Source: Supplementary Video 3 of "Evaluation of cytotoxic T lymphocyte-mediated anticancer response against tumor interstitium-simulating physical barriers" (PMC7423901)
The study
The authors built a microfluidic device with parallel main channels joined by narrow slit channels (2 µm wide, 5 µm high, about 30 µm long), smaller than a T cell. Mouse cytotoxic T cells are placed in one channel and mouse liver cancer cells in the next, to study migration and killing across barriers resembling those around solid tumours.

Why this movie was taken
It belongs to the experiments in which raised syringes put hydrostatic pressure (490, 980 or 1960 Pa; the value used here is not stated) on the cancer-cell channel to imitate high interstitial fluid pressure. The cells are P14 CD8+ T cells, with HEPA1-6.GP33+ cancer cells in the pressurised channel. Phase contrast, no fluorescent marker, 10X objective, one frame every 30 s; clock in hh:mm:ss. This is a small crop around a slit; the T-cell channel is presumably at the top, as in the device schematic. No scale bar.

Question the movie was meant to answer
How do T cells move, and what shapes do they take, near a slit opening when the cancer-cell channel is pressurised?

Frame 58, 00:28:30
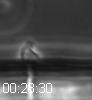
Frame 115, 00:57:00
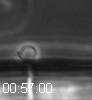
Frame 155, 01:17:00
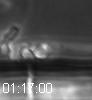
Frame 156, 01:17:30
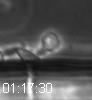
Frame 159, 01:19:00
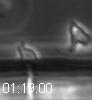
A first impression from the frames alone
Protrusion depth stays fixed for nearly three hours while the outer cell remodels continually. The darkened stretch reaches slightly more than one body width past the wall edge within about a minute of entry. By the notes it then stays constant through tent, dome, tilted and compact body shapes and several crowding events. An active protrusion held by a fluctuating balance of forces should advance and retreat. A fixed depth suggests a mechanical stop, such as a nucleus seated at the mouth, a wedged tip or a local feature of the slit. The outer cortex therefore appears uncoupled from the part inside. T cells in the study's Supplementary Video 2 cross similar slits in minutes, so this is unusual, although it is one cell in one slit.

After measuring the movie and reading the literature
Stalled T cell's hidden slit arm not fixed
One killer T cell kept part of itself inside a narrow pressurised slit for about three and a half hours; the fixed depth seen by eye ends where the on-screen clock begins, and below the clock the slit darkening slowly spread and later drew back, probably, but not provably, because the tip of the same cell moved.

The first reader saw a T cell push a process a little over a body width into a slit and hold it there for nearly three hours, and proposed a mechanical stop. What cannot be tested comes first: the slit's far end is out of frame, the clock covers its middle, no nucleus is labelled, and this is the only pressurised movie, with one cell. 

The occupancy is real. Slit brightness, corrected against neighbouring wall, drops at frames 9-11, is almost constant to about frame 350, and recovers near frame 432, when the cell lets go. It is not a body halo: a cell at the mouth in frames 6-8 causes none, and darkening persists when the body lies aside.

The fixed depth is not demonstrated. The apparent end, about row 82, is where the burned-in clock starts, on a slit already near saturation. When I hid the distal slit in five Video 2 events, all five moving fronts looked fixed. Below the clock, darkening begins 1.5-2 minutes after entry, spreads from row 96 to the crop edge by about frame 185, and steps back at frames 332-336, before the reader's interval ends; later it cycles. Side bands show no such step, which is several times the null variation.

Whether this deep signal is the same cell's tip is inferred. For it: its timing after entry, co-variation with the middle slit after frame 352, and clearing as the body leaves. Against it: rows nearer the mouth do not share the step, do not co-vary during residence, and the deepest rows later become brighter than an empty slit. At the strictest threshold the front moves only about two rows. Something entering from the cancer side remains possible.

In Video 2, nine of twelve events reached the far end and three were withdrawn; one of those hovered partway for about 17 minutes. So short partial stalls occur without pressure being described, and a filled slit looks steady there too. None of the two other movies shows an hours-long T-cell hold.

Uncoupling of the cortex is not established, because neighbours contaminate the body measure. The nuclear stop and the role of pressure are untested.

The paper already shows this cell in Fig. 7b as a failed transmigration with a lollipop sprout, and reports 1, 0 and 0 transits at the three pressures. T cells stalled with protrusions through a barrier are known (PMC3777879). What remains is a possible slow creep and slip of one partly hidden process: low interest.

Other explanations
1. Nucleus stopped at the mouth. For: 2 x 5 um slit, body stays outside; myosin-IIA-deficient T cells stall with protrusions through and nucleus above (PMC3777879). Against: explains a stalled body, not a fixed tip. Untested; about 30 % as cause of the stall.
2. Hydraulic counter-pressure or flow. For: 1, 0 and 0 successful transits at 490, 980 and 1960 Pa. Against: not varied in this movie. Untested; about 45 % as cause of the stall.
3. Wedged tip or local defect at row 82. Against: darkening extends beyond the clock from frames 12-13. About 10 %; only fully excluded if the deep signal is the same cell.
4. Deep rows reflect a cancer cell or medium change at the far end. For: step at 332-336 absent from rows 66-81; no residence co-variation; late over-brightening. Against: late mid-deep co-variation and clearing with the body. About 25 %.
5. Body halo or defocus. Against: no darkening with a cell at the mouth; persists with body aside. Below 5 %.
6. Slit widening after plugging. For: most shallow rows switch within 1-2 frames. Against: row order, and moving fronts with the same darkening in Video 2. About 8 %.

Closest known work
Nearest: PMC7423901 (source, opened): same cell, failed passage and sprout; left over is only the slit-depth time course. 
PMC3777879 (opened, passages): stalled activated T cells with protrusions through endothelium and nucleus above; same stalled-body shape, but myosin-IIA knockout and no opposing pressure in a slit. 
PMC12307229 (opened, passages): dendritic cells in 1.2-2.5 um constrictions carry centrosome and actin ahead of the nucleus; different cell, no opposing pressure. 
PMC12140350 (opened, passages): pioneer neutrophils slowed by an interface that exerts confining pressure, with frontward protrusions and rearward nucleus; different device. 
PMC6527389 (search result only, not opened): T cells migrate upstream on ICAM-1.

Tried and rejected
Depth from the slit centre above the clock: rejected, near-saturated and ends at the overlay. Rows 82-92: rejected, clock digits dominate. Fig. 7b without the low clock: tried, slit too white to show a tip. Deep-shallow correlation as proof of one cell: failed during residence. Body-protrusion correlation as proof of uncoupling: rejected, neighbours contaminate it. Micrometre calibration: not used, bar length and pixel size not given. Video 1 occupancy as a repeat: occupant not identified.

